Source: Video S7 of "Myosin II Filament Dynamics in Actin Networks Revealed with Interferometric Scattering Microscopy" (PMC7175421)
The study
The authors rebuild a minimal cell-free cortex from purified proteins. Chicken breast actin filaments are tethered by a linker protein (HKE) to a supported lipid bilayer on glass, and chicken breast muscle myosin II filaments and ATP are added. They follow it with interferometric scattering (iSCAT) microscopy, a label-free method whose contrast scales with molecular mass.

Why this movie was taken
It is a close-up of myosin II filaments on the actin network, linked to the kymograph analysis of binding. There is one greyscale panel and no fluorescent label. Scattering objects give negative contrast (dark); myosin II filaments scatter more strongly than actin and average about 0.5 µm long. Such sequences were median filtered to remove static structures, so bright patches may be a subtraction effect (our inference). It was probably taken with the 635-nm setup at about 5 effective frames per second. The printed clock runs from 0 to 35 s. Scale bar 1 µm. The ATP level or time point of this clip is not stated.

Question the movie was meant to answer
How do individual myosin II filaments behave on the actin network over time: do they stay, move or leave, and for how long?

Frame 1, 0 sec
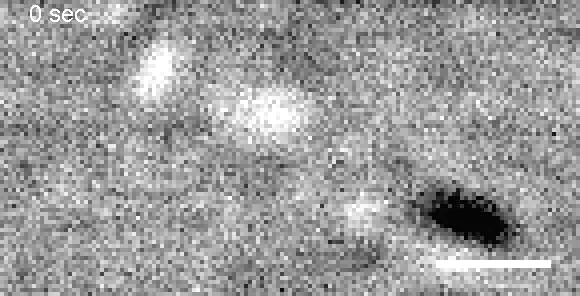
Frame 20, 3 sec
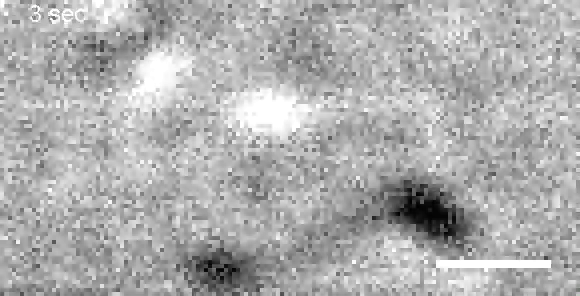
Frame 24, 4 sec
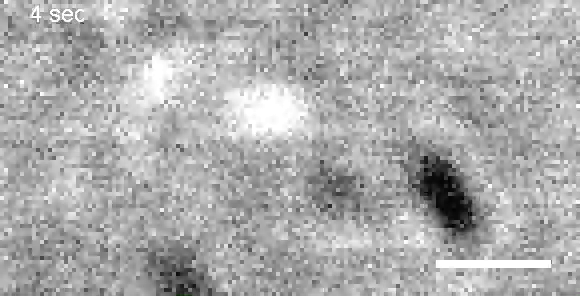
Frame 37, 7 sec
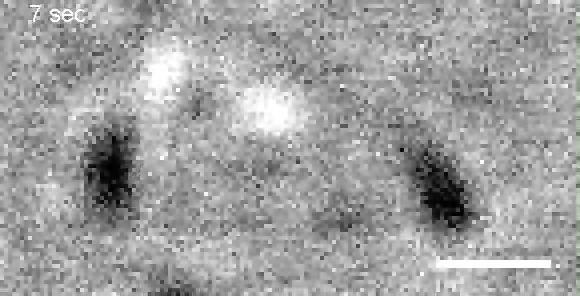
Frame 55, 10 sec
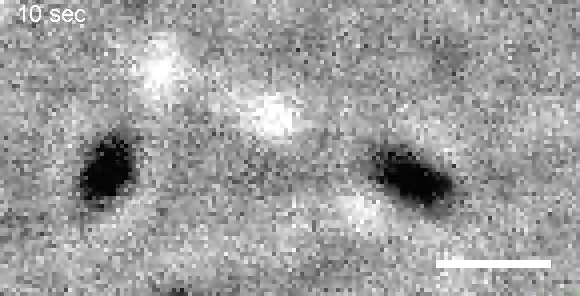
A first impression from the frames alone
Possible snap of a tensioned link: both ends separate and a weak blob is left on its path. Seen: at frame 20 a faint line joins the filament's leading end to the small scatterer. By frame 21 the line is gone, the filament end has swung away from the line, and a weak blob lies close to the line's former path. The small scatterer then moves away from the filament through frame 24. Inference: separation of both ends with a remnant between them is what a pulled actin filament or bundle would do on rupture or release, with the blob as relaxed actin. Motor-driven buckling and severing of actin is known from other reconstituted networks. A caution is that a faint bright patch near the blob's position suggests something is often there anyway.

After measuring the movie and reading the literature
Brief faint link, then a motor filament swings
A faint thread joined a myosin filament to a small speck for one 0.2-second frame before the filament swung away, but it was not there one frame earlier and similar loose blobs had already appeared, so a snapped cable is not shown and ordinary wobbling is the likelier reading.

What cannot be tested comes first. There is one event, in one movie, in averaged and median-subtracted frames, with no label. Nothing here measures tension or identifies the faint material.

The first reader saw a pulled actin link snap between a large myosin II filament and a small scatterer. The raw sight is largely real. At frame 20 a faint band crosses the gap; about 0.3% of random background lines are as dark, and it is the only full link among the scored frames 19 to 129. In the next frame the filament turns 42 degrees about its nearly still right end. A weak blob sits in the gap and the scatterer moves off.

The snap reading then meets three difficulties. The link has no history: one frame earlier, with the scatterer already present, no link is found, in a test that does recover a synthetic line of the same strength. A link weaker than about three fifths to four fifths of that strength would be missed. The blob is not new: blobs or tails of the same depth are there in frames 15 and 18, and afterwards it disappears and returns. This meets the reader's own refutation test. And swings do not need a link: of 13 turns of 20 degrees or more that could be tested, 12 had no detected link before them, and of 4 tested turns of 35 degrees or more, 3 had none. The detector is weak in frames 46-80, where it recovered only 10 of 35 injected lines. The direction of the swing is not special either: tip motion along this axis, toward or away, occurs in most turns.

Some measurements go the other way. This is the only turn above 35 degrees in the first 119 frames, and it follows the only full link at once. Faint tails rise from 6 of 19 frames before to 21 of 25 after, although they were already frequent from frame 15.

The likeliest account, at about 0.7, is a weakly held filament swinging its free end beside loose material that lay across the gap for one frame, and a second myosin filament moving off at a plausible speed. The attachment and identities are inferred. The source paper draws and measures this angular fluctuation, and its figure of this very clip misses the gap. Release or breakage keeps about 0.13. Myosin-driven breakage of membrane-bound actin was published in 2013, by compression and at low ATP. Three other movies were viewed and could not test the event.

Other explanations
1. Tensioned actin link ruptures or releases (0.13). For: 1 of 1 full links is followed at once by a large swing away; tails rise from 6/19 to 21/25 frames. Against: no link one frame earlier at >= about 80% of its frame-20 strength; similar blobs earlier; scatterer motion steady, not a decaying recoil; blob comes and goes. Vogel 2013 saw fragmentation at 0.3-1 uM regenerated ATP but not at 10-100 uM; ATP in this clip is not stated. A weaker link (-20 grey or less), or one formed between frames, is not excluded.
2. Motion trace of a passing fragment averaged over five raw frames (0.1). For: five-frame averaging. Against: the supplement estimates a free filament leaves a 200 nm radius in under 10 ms, too brief for much signal.
3. Noise or median-subtraction artefact (0.07). For: actin contrast at 635 nm is only -0.002 +/- 0.001, the line was chosen after viewing, bright patches lie at the blob site. Against: a static median cannot make a one-frame dark line; line rarity about 0.3%.

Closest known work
PMC7175421 (source, opened): same clip and same kind of angular fluctuation; the one-frame line and blob are not mentioned. PMC3545444 (Vogel 2013, opened in part): nearest for the rival; myofilaments buckle, break and compact membrane-bound actin and can drag a broken piece, but with labelled actin, at low regenerated ATP, and by compression, not a tensed cable snapping. Murrell and Gardel 2012 (buckling and severing) is known only from the source's reference list, not opened. PMC7846802 and PMC9669029: abstracts only. What is left as new: only an unexplained faint line in one frame.

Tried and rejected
Fixed-path darkness as a link detector (the blob fills part of it), replaced by the tracked continuous-path search, whose sensitivity was then checked with injected lines and found poor in f46-80 (10 of 35). My first reliance on tip direction as evidence for recoil: dropped, since tip moves lie along this axis, in either direction, in most turns. Fixed-ROI controls near large objects (SD 49-61) are unusable. The right-hand control of the ray scan may include other objects. Turns at f143, 146 and 149 come when the filament dims and were not tested for a link. Contrast in absolute units was not derived: the movie's grey mapping is not given.

